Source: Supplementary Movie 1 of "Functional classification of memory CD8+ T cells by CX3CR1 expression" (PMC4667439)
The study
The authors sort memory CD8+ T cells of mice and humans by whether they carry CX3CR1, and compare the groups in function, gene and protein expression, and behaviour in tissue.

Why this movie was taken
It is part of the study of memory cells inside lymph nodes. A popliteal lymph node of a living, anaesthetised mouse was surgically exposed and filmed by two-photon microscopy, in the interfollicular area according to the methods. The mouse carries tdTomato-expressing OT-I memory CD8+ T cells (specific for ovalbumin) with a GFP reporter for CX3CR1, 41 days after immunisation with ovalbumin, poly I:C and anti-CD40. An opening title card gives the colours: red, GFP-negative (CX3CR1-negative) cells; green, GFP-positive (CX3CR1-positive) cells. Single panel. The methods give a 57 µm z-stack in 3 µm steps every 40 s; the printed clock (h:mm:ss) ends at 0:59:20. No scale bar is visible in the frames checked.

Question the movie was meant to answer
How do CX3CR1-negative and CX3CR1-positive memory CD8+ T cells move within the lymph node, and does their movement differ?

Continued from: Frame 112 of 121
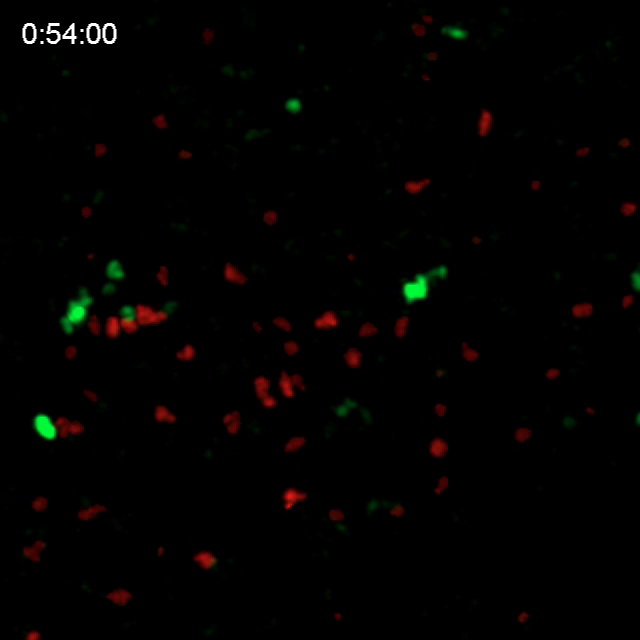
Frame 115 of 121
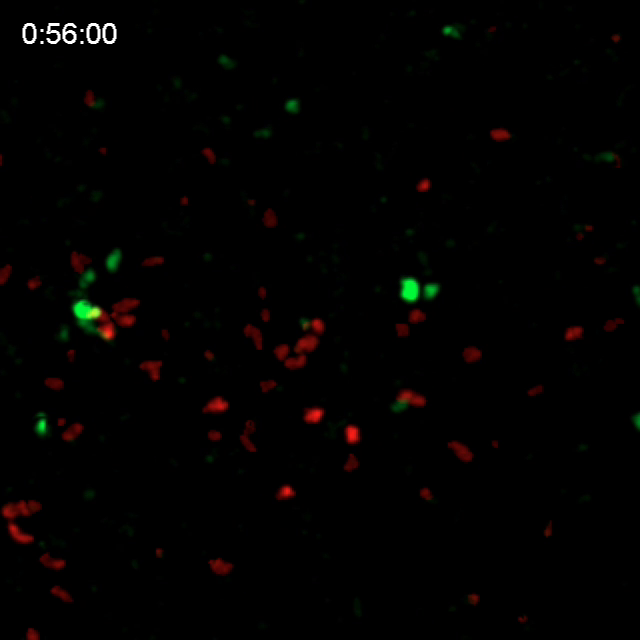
The mixed gathering around the leftmost CX3CR1-positive cell outlasts most earlier clumps, about four minutes since 52:00. CX3CR1-negative neighbours bunch at 54:40 and fan out by 56:00, but some still lie against the bright cell, which rounds up, elongates and rounds again with little travel. An unseen dendritic cell could hold both subsets here; the overlap of their signals may only reflect depth.

The right-hand "branched" cell resolves into two CX3CR1-positive bodies by 56:00, so its branch was largely the dimmer neighbour.

The fixed lower-left CX3CR1-positive cell turns hollow within 40 s, then crescent-shaped, then dim, while its CX3CR1-negative neighbours draw slightly away. This is too fast for Cx3cr1 shutdown; leakage from a dying cell is possible, but a signal-processing or depth effect is likelier, since similar changes reversed earlier.

Elsewhere, CX3CR1-negative cells collect again near the centre and lower left by 56:00, while one bright one stays within a body length, so pausing remains shared.

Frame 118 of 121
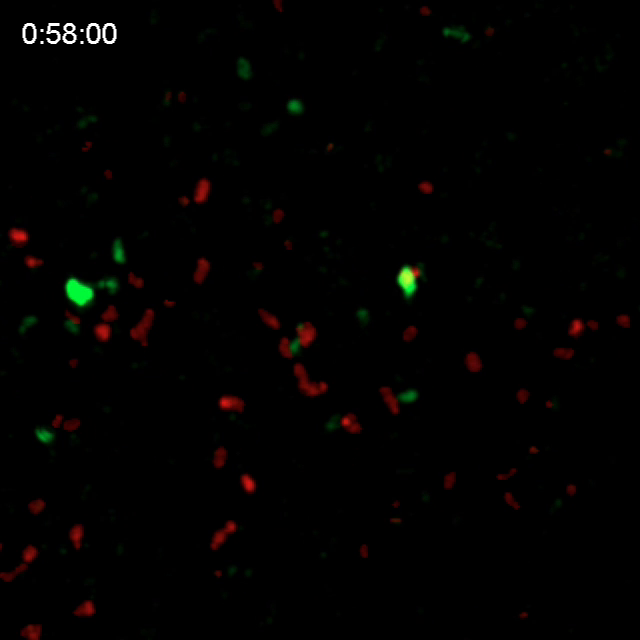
The mixed gathering around the leftmost CX3CR1-positive cell loosens after roughly six minutes, so even this longer-lasting encounter is temporary. CX3CR1-negative neighbours spread out, while the bright cell appears as two rounded bodies at 57:20, then one broad body about a body length toward the upper node at 58:00. This could be one cell reshaping or two overlapping cells, but its local stay continues.

At the right, a CX3CR1-negative cell apparently approaches the bright CX3CR1-positive cell from below by 56:40, then overlaps first its lower and then its upper part. Sliding along it on a shared strand, or passing at another depth, would explain this better than stable pairing.

The fixed lower-left CX3CR1-positive cell regains full brightness at 56:40 and dims again by 57:20. This reversal argues against the leakage from a dying cell considered earlier and favours a signal or depth effect.

The lower-left CX3CR1-negative row disperses, whereas one bright CX3CR1-negative cell still lingers left of centre, so neither subset has a single mode of movement.

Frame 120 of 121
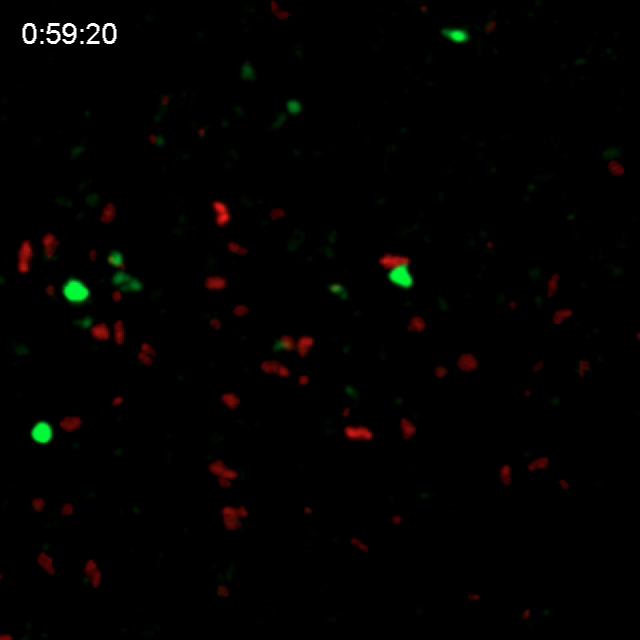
Both memory subsets end the hour still patrolling, with no single pattern belonging to either. A CX3CR1-negative cell left of the upper centre crawls steadily just over a body length in 80 s. Another finishes sliding along the right-hand bright CX3CR1-positive cell: their overlap at 58:00 resolves, and by 59:20 it lies stretched across that cell's upper edge. This supports passing on a shared strand or at another depth, though contact cannot be excluded, while the bright cell barely shifts.

The leftmost CX3CR1-positive cell narrows and rounds up in place as CX3CR1-negative neighbours below it spread out and dimmer CX3CR1-positive cells stay alongside. The lower-left one again regains full, round brightness, passing through a hollow look at 58:40; this further supports a signal or depth effect.

Overall, a few CX3CR1-positive cells, mostly bright but at times dim, hold small territories, perhaps at dendritic cells. Others roam among mostly mobile CX3CR1-negative cells, some of which also linger. Any average speed difference rests on whole populations, not on these easily followed individuals.

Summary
Forty-one days after immunisation, ovalbumin-specific memory CD8+ T cells of both subsets occupy the same region of the lymph node and crawl through it. T cells are known to crawl by actin-driven amoeboid motion along stromal fibres, scanning dendritic cells (PMC4865483); neither partner is labelled here. At 0:00, CX3CR1-negative cells outnumber CX3CR1-positive ones two or three to one; by the last ten minutes it is about four to one, because more CX3CR1-negative cells are detected, through entry or a change of depth. By 6:40, both subsets are moving, the easily followed CX3CR1-positive cells at roughly a cell length per minute. CX3CR1-negative cells repeatedly gather and disperse, for example around 6:40, 21:20, 39:20 and 51:20, usually within minutes. From about 15:00, a few CX3CR1-positive cells, mostly bright, linger in small territories while others roam. That confinement varies: the brightest left-hand cell ends about three body lengths away between 14:40 and 39:20, and the one below it leaves the field by 22:40. A different lower-left cell stays within about a body length from about 20:00 to the end. Encounters between subsets are mostly brief, although a mixed gathering lasts about six minutes from 52:00, and CX3CR1-negative neighbours lie against the lower-left cell for about six minutes from 48:40. Patrol continues at 59:20, without visible death, division or reporter switching.

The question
The movie answers this partly. It shows clearly that both subsets reside in the node and that both crawl, pause, turn and elongate. CX3CR1-positive cells travel about three body lengths within minutes at frames 94 and 106, so CX3CR1 expression does not preclude patrol. When detected cells are linked from frame to frame, CX3CR1-positive cells move on average about a quarter less than CX3CR1-negative ones, both per 40 s and over 2 min 40 s; the difference persists among well-separated cells. It is therefore a modest difference in average displacement with broad overlap, not two separate behaviours. It leans partly on a few long-followed bright cells: the near-top cell, which returns to its place over 45 minutes, and the lower-left cell. Dimmer CX3CR1-positive cells lie in between. Some CX3CR1-negative cells also linger (frames 53, 94 and 115). One field of one mouse, uncertain identities in crowds and a flattened view of depth leave the size of the difference open; without a scale, no absolute speed follows.

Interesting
Bright CX3CR1-positive cells seem less mobile than dim ones, though the averages are not clearly separable and one dim cell also lingers for about 30 minutes. Higher expression could mark a distinct memory state, or some bright cells could be contaminating myeloid cells, which also express Cx3cr1; tdTomato is hardly visible inside bright GFP-positive cells in this rendering, so the movie cannot tell. Confidence is low, since depth affects brightness. Tracking cells binned by depth-corrected GFP, requiring tdTomato in each, would test this.

CX3CR1-negative cells gather repeatedly in nearby places, most tightly at 39:20, and disperse within minutes. Shared dendritic-cell or stromal sites could draw them. Close neighbours are only about a tenth more frequent than when the same positions are shuffled in time, and a cluster as tight as that at 39:20 also arises in shuffled data. I am confident of the gatherings, much less that they reflect attraction beyond shared preferred areas. Labelled dendritic cells and stroma would test this; blocking CCR7 or CXCR3 could probe the cues.

Both subsets linger around the leftmost bright CX3CR1-positive cell from 52:00, and around the lower-left one from 48:40. They might share antigen-presenting cells or local signals, but overlap in depth may mimic contact, so confidence is low. Three-dimensional contact analysis with a calcium reporter could distinguish signalling from passing traffic.

